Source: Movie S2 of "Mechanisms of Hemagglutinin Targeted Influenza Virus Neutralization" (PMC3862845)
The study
The authors use live imaging, fusion assays, blots and electron microscopy to ask how human antibodies against the influenza surface protein hemagglutinin (HA) interfere with different steps of the viral life cycle.

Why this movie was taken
It follows virus and a stem-binding antibody in live MDCK (dog kidney) cells. A/Puerto Rico/8/1934 (H1N1) virus labelled with the lipophilic dye R18 (red) was pre-incubated for 1 h with antibody CR6261 labelled with Alexa Fluor 647 (green); CR6261 binds the HA stem of Group 1 influenza A viruses. Cells received the mixture for 15 min, then neuraminidase to remove virus left outside, and were washed. Nuclei are blue (Hoechst), microtubules white (TubulinTracker). Single panel, 40X objective, about 40 min after incubation. Movies were recorded at 4 frames/s, alternating between two channels, for 3-5 min, so red and green signals of a fast-moving object can appear offset. The time between the frames of this file is not stated; no clock or scale bar is visible.

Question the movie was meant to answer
Where are the virus and antibody signals relative to each other and to the cells, and how does each behave over time?

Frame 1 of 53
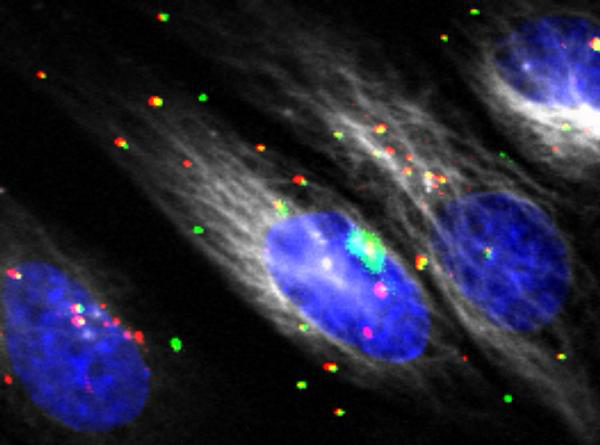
Influenza virus normally attaches through HA to sialic acid on the cell surface, enters by endocytosis and rides microtubule motors, largely dynein, toward the nucleus. As endosomes acidify, HA refolds and fuses the viral and endosomal membranes. CR6261 clamps the HA stem, and in other work such antibodies block this refolding; CR6261 itself showed no hemagglutination inhibition, so receptor binding is largely intact (PMC2596486). The experiment therefore asks whether antibody-coated virions still enter, and whether antibody stays with them.

About 40 min after exposure, these MDCK cells appear to contain virus with antibody still attached. Many spots carry both R18 and CR6261, along the microtubule-rich extensions and near the nuclei. Their two signals are often displaced in a similar direction, so channel misalignment probably contributes as well as motion. Virus clusters beside the nuclei of the left and right cells, suggesting inward transport. These clusters are mixed: in the left cell the two largest spots carry both labels, while smaller R18 spots strung along the nuclear edge lack visible antibody, which could mean sparse coating, dissociation or degradation. Antibody-only spots may be free aggregates or poorly dyed virus. The middle cell has a large CR6261-rich patch containing R18 overlapping its nucleus, perhaps clumped virus or a loaded endosome above or below it; a flat view cannot show nuclear entry. Spots beyond visible microtubules may lie on thin cell margins or the glass. One frame cannot establish movement or fusion.

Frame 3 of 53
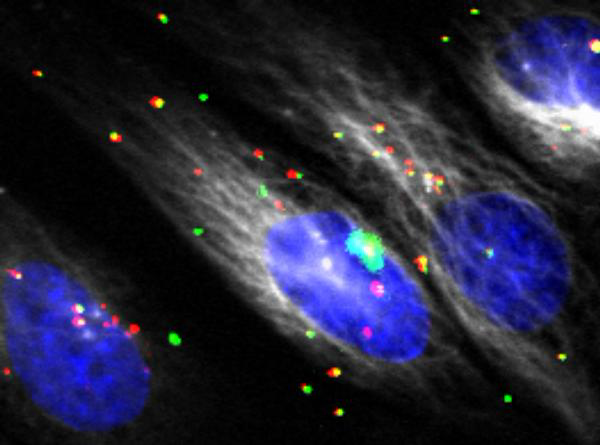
Antibody-bearing virus is on the move inside these cells, and the traffic runs both ways. In the middle cell, one R18 spot with little CR6261 advances stepwise toward the nucleus along the microtubule array, as dynein-driven endosomes would. A double-labelled spot farther out moves slightly inward, then back outward. Such reversals are probably dynein and kinesin competing on the same endosome.

Just outside that nucleus, overlapping R18 and CR6261 come apart: the antibody signal travels outward along the microtubules while R18 stays nearly still. Because the gap widens over two steps, channel delay alone is a poor explanation. The antibody may have been sorted away from viral dye, or two endosomes may simply have crossed; this is not evidence of fusion.

The large CR6261-rich patch and the right cell's perinuclear cluster barely move, suggesting anchored or arrested cargo. Several spots beyond the visible microtubules shift, so those are unlikely to be stuck to glass.

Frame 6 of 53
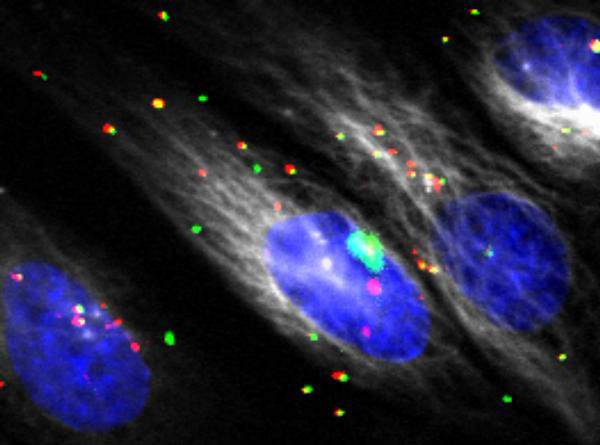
Antibody-coated virus is being hauled outward as well as inward, with CR6261 still aboard. Along the middle cell's margin, a double-labelled spot jumps outward: its antibody signal leads for one frame, then R18 catches up and both continue together. A second spot farther out also moves toward the cell edge, and its R18 swaps from trailing to leading. Such brief, reversing offsets fit one particle imaged in alternating channels, so they do not show antibody loss. Outward runs are probably kinesin-driven.

The antibody-rich spot that left the perinuclear R18 is different: it continues outward while that R18 stays near the nucleus, so these are now separate cargoes, whether by sorting or chance crossing.

Between the middle and right cells, a compact double-labelled cluster spreads into several spots, perhaps clustered endosomes separating or one dividing. In the left cell, an R18 spot with little antibody slides along the nuclear edge, so perinuclear virus is not all arrested. The large CR6261-rich patch stays put.

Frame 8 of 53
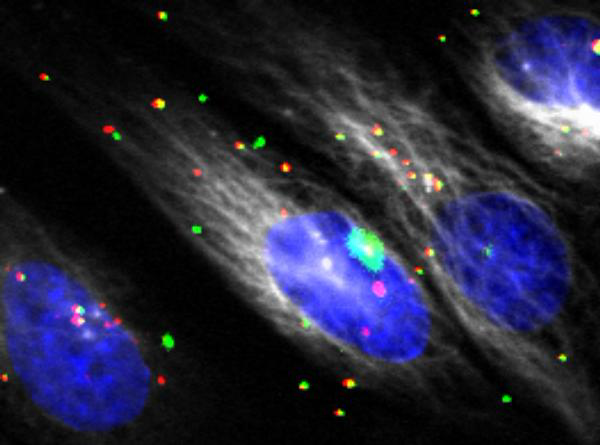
Perinuclear virus can still leave: in the left cell, the R18 spot that was sliding along the nuclear edge runs outward, fast then slower, with no visible CR6261. That is probably a kinesin run, so an endosome reaching the nucleus is not committed to stay. In the middle cell, two R18-rich spots on the same microtubule array drift slightly in opposite directions, one toward the nucleus.

Most antibody-coated virus keeps CR6261 aboard. Between the middle and right cells, the loosened cluster rearranges into distinct double-labelled spots. Below the middle cell, another shifts with both labels, and the outermost spot along that cell's extension moves inward, then partly back.

One spot on the middle cell's margin may be an exception: its CR6261 shifts inward while R18 stays put, and the gap widens. This could be separation, or a moving particle caught between channels. On the opposite margin of the same cell, an antibody-rich spot keeps moving without detectable R18. The large CR6261-rich patch remains anchored.

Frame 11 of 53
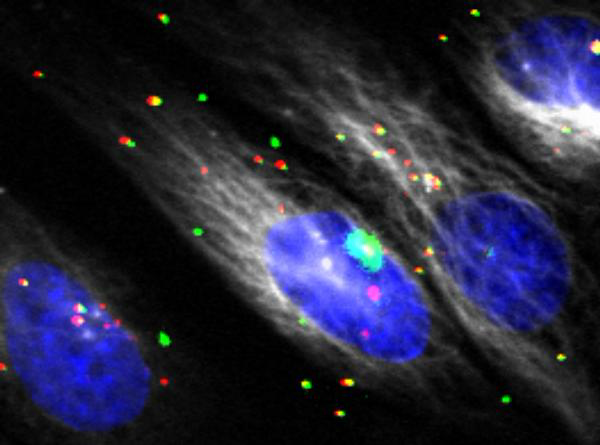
The pair on the middle cell's margin behaves as one cargo. R18 follows CR6261 inward, quickly then slowly, and both slip slightly outward by the end, so the earlier gap was mostly a moving particle sampled in alternating channels and no longer supports antibody loss.

A second double-labelled spot on the cell's opposite side shows the same thing more sharply. CR6261 smears into a streak ahead of R18, probably because it moved fast during exposure; R18 then catches up, and the rejoined pair backs up a little. Such quick inward runs with partial reversal suggest dynein-driven endosomes meeting kinesin pull. Antibody coating therefore does not prevent inward transport, and CR6261 stays with the virus during it.

The antibody-rich spot nearby, still without detectable R18, turns toward the right cell on a separate path. The outermost spot on the extension shifts outward, and the left cell's escaped R18 spot creeps only slightly farther. The large CR6261-rich patch remains anchored.

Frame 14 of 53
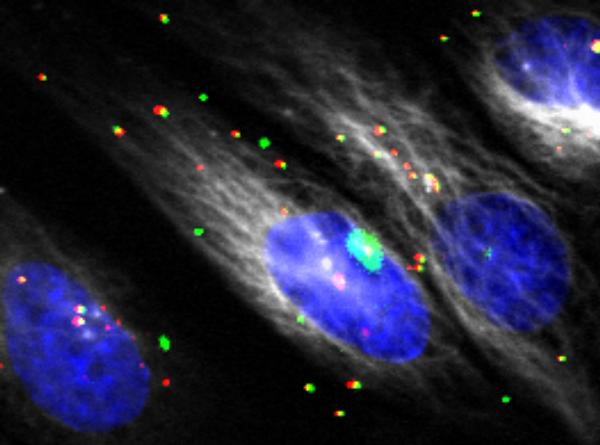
Virus is still being moved along the cell's tracks at the nucleus. In the middle cell, an R18-rich spot with little CR6261 sits almost still over the nucleus, then runs with growing steps toward bright tubulin foci overlying the same nucleus. If those foci mark the centrosome, this is probably dynein pulling an endosome to the microtubule minus ends. So directed a run fits cargo above or below the nucleus better than virus inside it.

A small, faint R18 spot goes the other way, leaving the edge of the large antibody patch and reaching a double-labelled pair between the middle and right cells. The pair also draws together, perhaps endosomes gathering; fusion of their membranes cannot be judged.

On the middle cell's margin, a double-labelled spot runs outward: CR6261 jumps ahead, then R18 follows and rejoins it, again one cargo sampled in alternating channels. On the extension, one double-labelled spot shifts outward while its larger neighbour moves inward. The antibody-rich spot turns back outward, still without R18. The patch remains anchored.

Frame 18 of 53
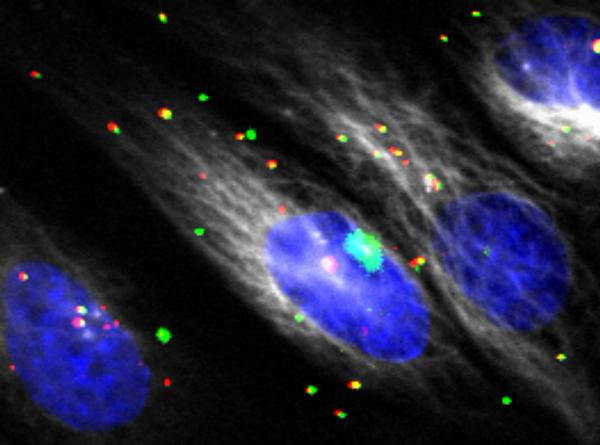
The virus that was heading for the bright tubulin foci over the middle cell's nucleus has reached them: the R18-rich spot creeps, then jumps, and now overlaps the nearer focus. This strengthens the reading of dynein carrying an endosome to the centrosomal region, though the focus has not been confirmed as a centrosome.

On the middle cell's margin, the antibody-rich spot without R18 travels outward, briefly overlaps a double-labelled spot, then backs away alone. The virus keeps its R18 and some CR6261, so the two cargoes probably touched or crossed without merging. This shows how crossing paths can mimic gain or loss of antibody.

Between the middle and right cells, the double-labelled pair and its small R18 companion draw into one compact cluster, and R18-rich spots along the right cell's microtubules also bunch up. Both suggest endosomes gathering. On the middle cell's extension, the outermost double-labelled spots move outward while their larger neighbour shifts inward. The large antibody patch stays anchored.

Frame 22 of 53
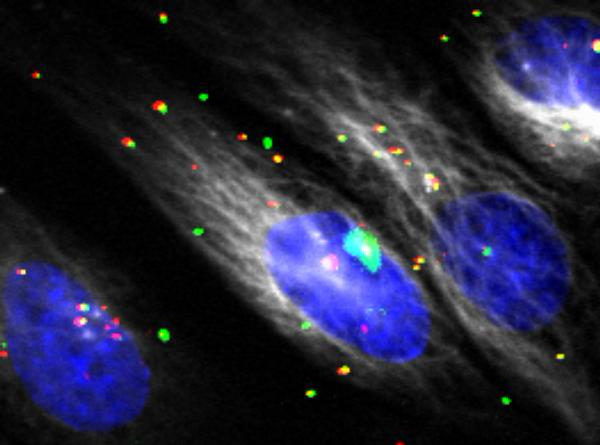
Perinuclear virus leaves and also returns. In the left cell, the escaped R18 spot pauses, then runs back to the nuclear edge and disappears there as a new R18 spot appears in the perinuclear cluster, so it has probably rejoined. At the middle cell's bright tubulin focus, R18 stays put, consistent with docking near a centrosome.

On the middle cell's extension, the double-labelled spot creeps outward, then reverses and accelerates inward. CR6261 leads and R18 catches up, again one cargo. Its larger neighbour ends by moving outward, so motor balance is probably set endosome by endosome. Below the cell, another double-labelled spot runs out of view, antibody leading.

The antibody-rich spot touches the same double-labelled virus again and leaves inward, still without R18, strengthening contact without merging. Between the middle and right cells, the compact cluster repeatedly opens and closes, so its earlier gathering was transient rather than lasting fusion. The large patch remains anchored.

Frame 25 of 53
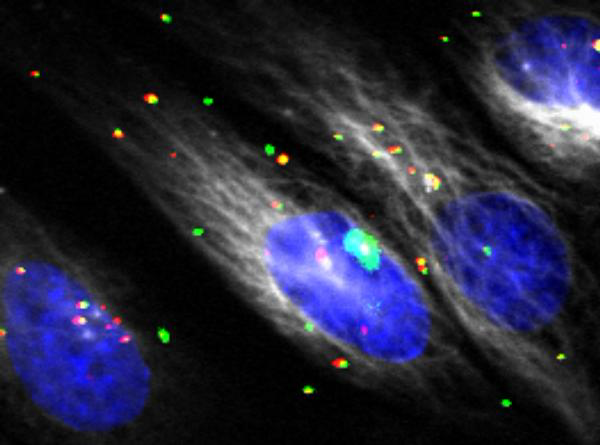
Virus cargoes carrying antibody can converge. On the middle cell's margin, one double-labelled spot waits, then runs abruptly inward to its neighbour; after first overlapping, the two now look like a single, brighter spot containing both R18 and CR6261. This is probably endosomes meeting on shared tracks. Whether they fuse or only overlap is unknown, since earlier contacts proved transient. The antibody-rich spot beside them shifts only slightly and stays separate.

At the middle nucleus's outer edge, the R18 spot that CR6261 left behind early on shows CR6261 again, though the antibody-rich cargo is still well away. Either dim residual coating has come into focus or another cargo overlaps it, so its earlier R18-only state was not lasting proof of antibody loss.

Along the extension, traffic turns outward. Both double-labelled spots accelerate toward the cell tip, reversing the recent inward run; R18 leads in one and CR6261 rejoins it. A small R18 spot without visible CR6261 darts outward, then slows, so kinesin-like runs occur with or without antibody.

At the tubulin focus, R18 creeps slightly off centre, so the suggested docking is loose. One R18 spot also leaves the left cell's perinuclear cluster, along the nuclear edge. The large patch remains anchored.

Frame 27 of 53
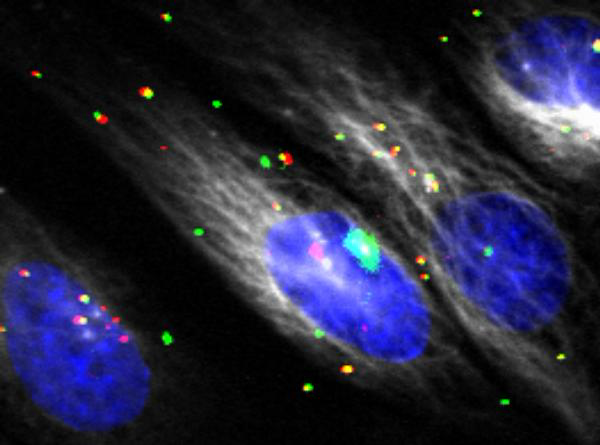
The apparent merger on the middle cell's margin is already loosening, which favours endosomes overlapping over membranes fusing. An extra CR6261 signal briefly stretches between the joined spot and its antibody-rich neighbour; then R18 sits to one side with a smaller double-labelled part and faint antibody traces beside it. Some of this may be fast motion caught between channels, so it does not show antibody leaving virus. The antibody-rich spot shifts slightly inward, still without R18.

In the left cell, one of the two large double-labelled spots that have sat in the perinuclear cluster since the start shifts away to the nuclear edge with both labels. Antibody-coated virus is therefore held there no more firmly than R18-only cargo.

Along the extension, outward traffic continues. One double-labelled spot runs on, with CR6261 now leading where it had overlapped R18, while its larger neighbour and the small R18 spot move more slowly, probably under kinesin pull.

Over the middle nucleus, R18 leaves the nearer tubulin focus and now lies between the two foci, weakening the case for stable docking. The double-labelled cluster between the middle and right cells opens again, and below the middle nucleus an antibody-rich spot and a double-labelled spot drift the same way. The large patch remains anchored.

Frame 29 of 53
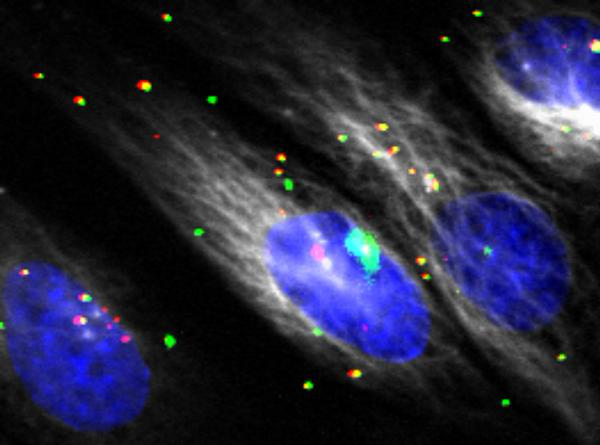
The apparent merger on the middle cell's margin was contact rather than lasting membrane fusion. It resolves into two spots, each carrying R18 and CR6261, with one displaced inward and then edging back toward the other. Two endosomes separating is the simplest reading, though division of one compartment is possible. Because both keep antibody, their parting is not antibody loss. The antibody-rich spot without R18 slips past them and accelerates toward the nucleus, probably under dynein, still a separate cargo.

On the extension, the leading double-labelled spot runs quickly outward with CR6261 ahead, then slows as the two signals close up. The small remaining offset resembles that of near-stationary spots, so the wider gap came from motion between channels. Its larger neighbour and the small R18 spot also advance outward, while a faint double-labelled spot shifts inward to the middle nucleus's edge.

R18 at the tubulin foci barely moves, and the large patch remains anchored.

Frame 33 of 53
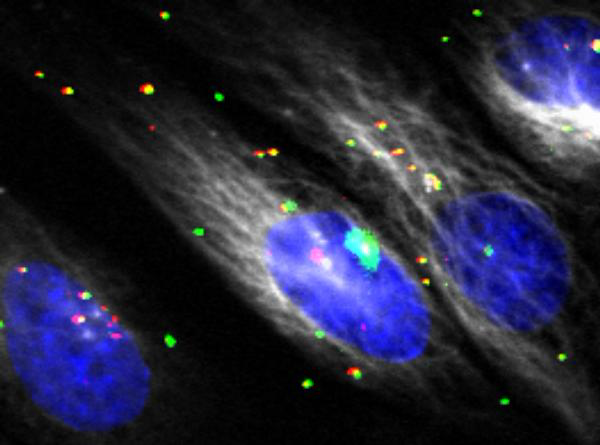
The antibody-rich cargo finishes its inward run at the edge of the middle cell's nucleus, probably pulled by dynein. It jumps, slows, and then stays against a faint double-labelled spot waiting there. That virus now looks richer in CR6261, but overlap could produce this, and this cargo's earlier contacts came apart.

Single endosomes also turn round without visible antibody. On the extension, the small R18 spot runs outward, slows, then comes back most of the way. In the left cell, an R18 spot leaves the nuclear edge, pauses just outside and returns. Such out-and-back trips fit kinesin and dynein alternating on one endosome, so perinuclear cargo is held only loosely.

The two double-labelled spots on the middle cell's margin overlap, part and realign while shifting outward, perhaps on neighbouring tracks; both keep CR6261. The extension's leading double-labelled spot keeps advancing outward, while its larger neighbour edges back inward. R18 at the tubulin foci and the large patch barely move.

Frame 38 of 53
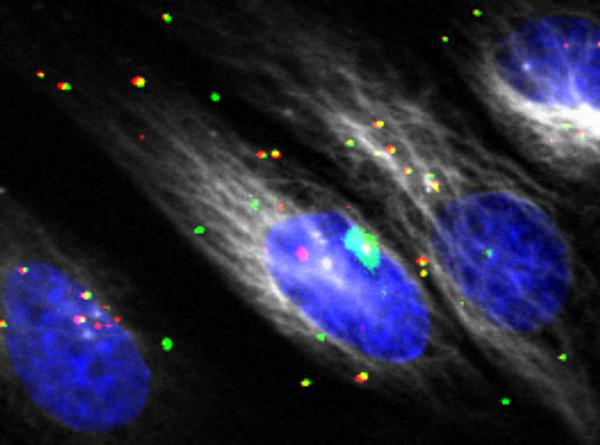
At the middle cell's nuclear edge, antibody and viral dye part company again. The CR6261-rich cargo darts off and returns, then leaves outward along the microtubules, growing fainter and more diffuse. The virus beside it still showed both labels during that brief absence, but by the end it shows R18 without visible CR6261. Overlap therefore does not fully explain the earlier double signal. This same R18 spot lost visible antibody at the start and regained it later, so a flickering, dim coating or a focus change is as likely as endosomal sorting of released antibody, and none of this reports fusion.

R18 near the tubulin foci holds still, then accelerates away toward the nucleus's outer end, so it was not permanently docked there. The extension's small R18 spot makes another out-and-back trip, probably kinesin and dynein alternating, while its larger double-labelled neighbour turns outward again.

The large patch stays anchored. The faint, flickering antibody specks beside it are not new: similar specks have come and gone over this nucleus since frame 1, so they give no evidence that the patch is shedding antibody.

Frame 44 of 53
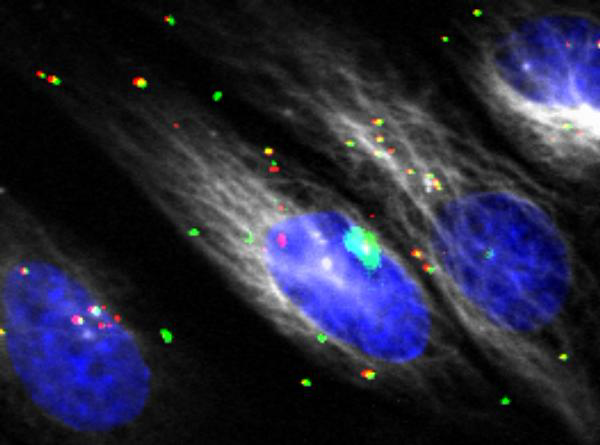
Virus with antibody still aboard moves back into the perinuclear cluster. In the left cell, the double-labelled spot that had moved out of this cluster waits at the nuclear edge, then accelerates inward, CR6261 briefly leading, and lands over one of the two bright tubulin foci there. Dynein probably pulls it, and the focus may be a centrosome. Coating with CR6261 therefore does not bar virus from this region, although this is a return rather than a first arrival; whether fusion follows is not shown.

In the middle cell, the diffuse CR6261 cargo moves outward, fades while returning toward the nucleus, then brightens again. That recovery favours focus change over antibody breakdown. The faint specks over the nucleus drop out and reappear only weakly, which also suits signal hovering near the detection limit. R18 over the nucleus continues more slowly toward its outer edge, and a second, dimming R18 spot over the same nucleus fades from view, through focus change, bleaching or dye loss.

On the margin, one of the paired spots jumps inward past its partner; CR6261 first leads, then the order reverses, fitting one cargo sampled between channels. At the extension's tip, a double-labelled spot runs outward and stalls against another, while the small R18 spot jumps inward.

Along the right cell's microtubules, a double-labelled spot moves off, leaving weaker R18 behind: endosomes parting, or one dividing.

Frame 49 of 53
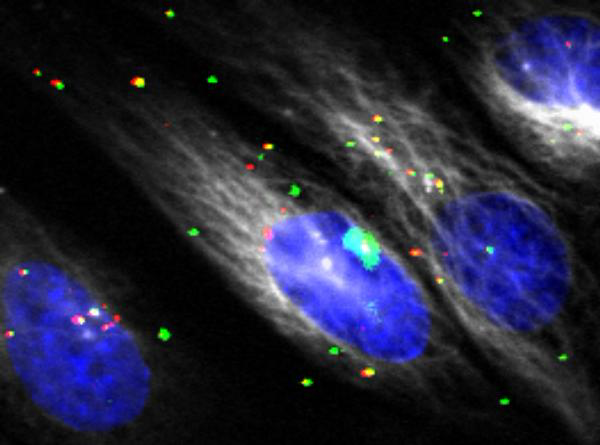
An antibody cargo and a virus cargo meet at the middle cell's nuclear edge, then separate. The R18 spot that had been over the nucleus moves to its outer edge as the diffuse CR6261 approaches. The two overlap for one frame, then CR6261 runs past a fainter R18 spot and away toward the cell margin, while the R18 stays behind. CR6261 becomes compact and brighter as it leaves, further evidence that its earlier fading was a focus or shape change rather than degradation. Its partner's exit past the nuclear outline supports cargo above or below the nucleus.

On the margin, one double-labelled spot runs outward, then reverses. CR6261 ends displaced from R18 toward the neighbouring virus; whether it rejoins will separate channel delay from antibody loss.

Other pairings also loosen: the stalled spots at the extension's tip draw apart, and a double-labelled spot between the middle and right cells leaves its partner, both probably by motor-driven transport. The large patch stays anchored.

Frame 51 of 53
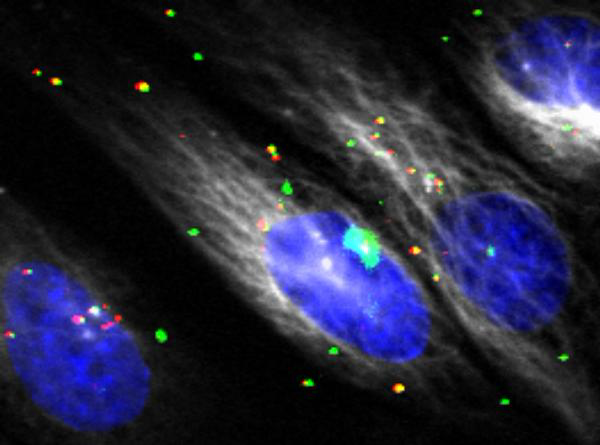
A single cargo carrying both virus and antibody runs along the middle cell's lower margin, clearly showing how alternating channels mimic separation. CR6261 jumps ahead of R18, leaving two spots, but CR6261 then stops almost where it was and R18 catches up. The run was probably a brief motor burst, with antibody still aboard.

The upper-margin pair gives a similar answer. R18 follows CR6261 to the neighbouring virus, favouring delay over antibody loss, although close contact now makes it hard to assign antibody to either virus.

At the middle nucleus's outer edge, R18 that had lacked visible CR6261 shows it weakly again as it shifts outward. Dim residual coating or overlap with passing antibody could explain this, so its earlier R18-only appearance should not be read as antibody release. The antibody-rich cargo now hovers nearby, while another antibody-only spot beyond the upper margin moves away from the cell with a growing step.

On the extension, the small R18 spot jumps inward, then slips back slightly, again suggesting opposing motors. The large patch remains anchored.

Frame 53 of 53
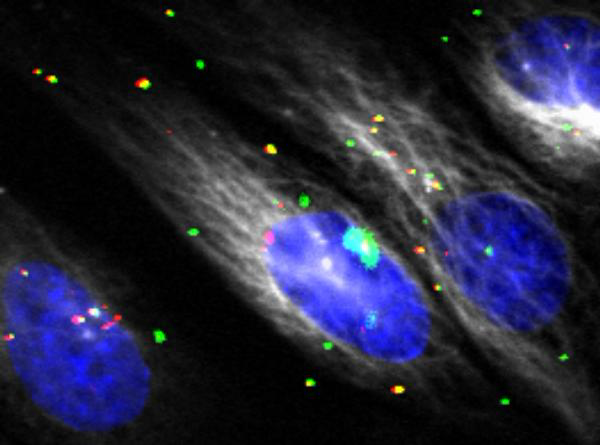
Virus and antibody on the middle cell's upper margin now sit in one compact double-labelled spot. The paired viruses draw together and stay overlapped, probably endosomes meeting again; their earlier contacts came apart, so fusion cannot be inferred.

At the nucleus's outer edge, R18 loses its faint CR6261 as it slips back over the nucleus. Its return fits loosely held cargo, and the flickering antibody fits overlap or dim coating better than a single release. The antibody-rich cargo jumps toward the nucleus, then slows. Another antibody-only speck runs toward the right cell with lengthening steps, probably motor-driven, while the one beyond the upper margin turns back toward the cell, then partly reverses.

On the extension, the small R18 spot runs outward again and slows. Over the middle nucleus, faint CR6261 gathers close to the dim second R18 spot, which is visible again, so that virus had not simply lost its dye. The large patch remains anchored.

Overall, CR6261-coated virus moves both ways and occupies perinuclear regions, mostly with antibody aboard. R18 across the field has fallen to about half its starting signal while CR6261 has hardly changed, probably bleaching. A stationary double-labelled spot beside the right cell has become almost antibody-only, so a spot without R18 is not necessarily free antibody. Blocked fusion would fit the persistence of both labels, but these labels do not measure fusion.

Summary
Influenza virions coated with CR6261 are probably carried in endosomes by opposing microtubule motors. The frame interval is unknown, so times are frame numbers, starting about 40 min after exposure.

Spots carrying both R18 and CR6261 lie along cell extensions and near nuclei from frame 1, including the two largest spots of the left cell's perinuclear cluster. They repeatedly run inward, stall and reverse, as expected if dynein and kinesin compete. One runs inward by frame 11, while another advances far along the middle cell's extension between frames 25 and 38. A double-labelled spot leaves the left perinuclear cluster around frames 25-27, waits at the nuclear edge and returns by frame 44, landing over a bright tubulin focus. An R18-rich spot crosses the middle nucleus, reaching a tubulin focus by frame 18 and the opposite nuclear edge by frame 49.

Margin cargoes meet in frame 25, part by frame 29 and meet again by frame 53, so contact need not mean fusion. One large CR6261-rich patch stays nearly anchored, creeping about a sixth of its own length. R18 falls to about half across the field while CR6261 hardly changes, probably bleaching. Nuclei and microtubules look identical in every frame, probably a still reference, so cargo cannot be matched to moving tracks.

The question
The movie answers this partly. It clearly shows many R18 and CR6261 signals together on peripheral and perinuclear spots (frames 1, 11, 25, 38, 53), and moving together in both directions. Offsets that close again (frames 8-11 and 49-51) show channel delay, not antibody loss. Some signals behave separately: antibody-only spots travel alone and R18-rich spots shuttle near nuclei. One R18 spot at the middle nucleus's edge loses visible CR6261 at frame 2, regains it by frames 23-36, loses it again and shows it briefly near the end, which argues against a single release. Because R18 fades, some antibody-only spots may be virus whose dye has dimmed.

Perinuclear delivery with antibody attached is therefore supported (frames 1 and 44). In a companion movie with a non-binding antibody, virus appears in cells with no detectable antibody, so the CR6261 signal here probably entered bound to virus. Whether each cargo is inside an endosome, and whether fusion is blocked, is not shown; there is no endosome marker or fusion readout.

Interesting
1. R18-rich cargo crosses the middle nucleus by way of a tubulin focus, then continues outward (frames 11-53), and in the left cell a double-labelled cargo stops at a similar focus (frames 44-53). The centrosomal region may be a transfer point rather than an endpoint. I am confident of the paths, less of the centrosome; test with pericentrin labelling, 3D tracking and dynein inhibition.

2. A second R18 spot over the middle nucleus dims in place, but unevenly: it partly recovers around frames 21-25, is lost around frames 42-45 and is faintly visible again in frames 48-53. Faint CR6261 specks flicker over that nucleus from frame 1 and lie close to it at the end. The recoveries favour focus change plus bleaching over dye dispersal after fusion. Confidence is moderate; test with z-stacks, bleaching controls and a content-release fusion reporter, with and without CR6261.

3. The large patch stays nearly anchored with R18 inside it while nearby spots move. It could be antibody-crosslinked virus at the surface or an immobile endosome. I am confident it hardly moves, unsure why; test with a pH-sensitive antibody dye, external quenching and monovalent CR6261 Fab.

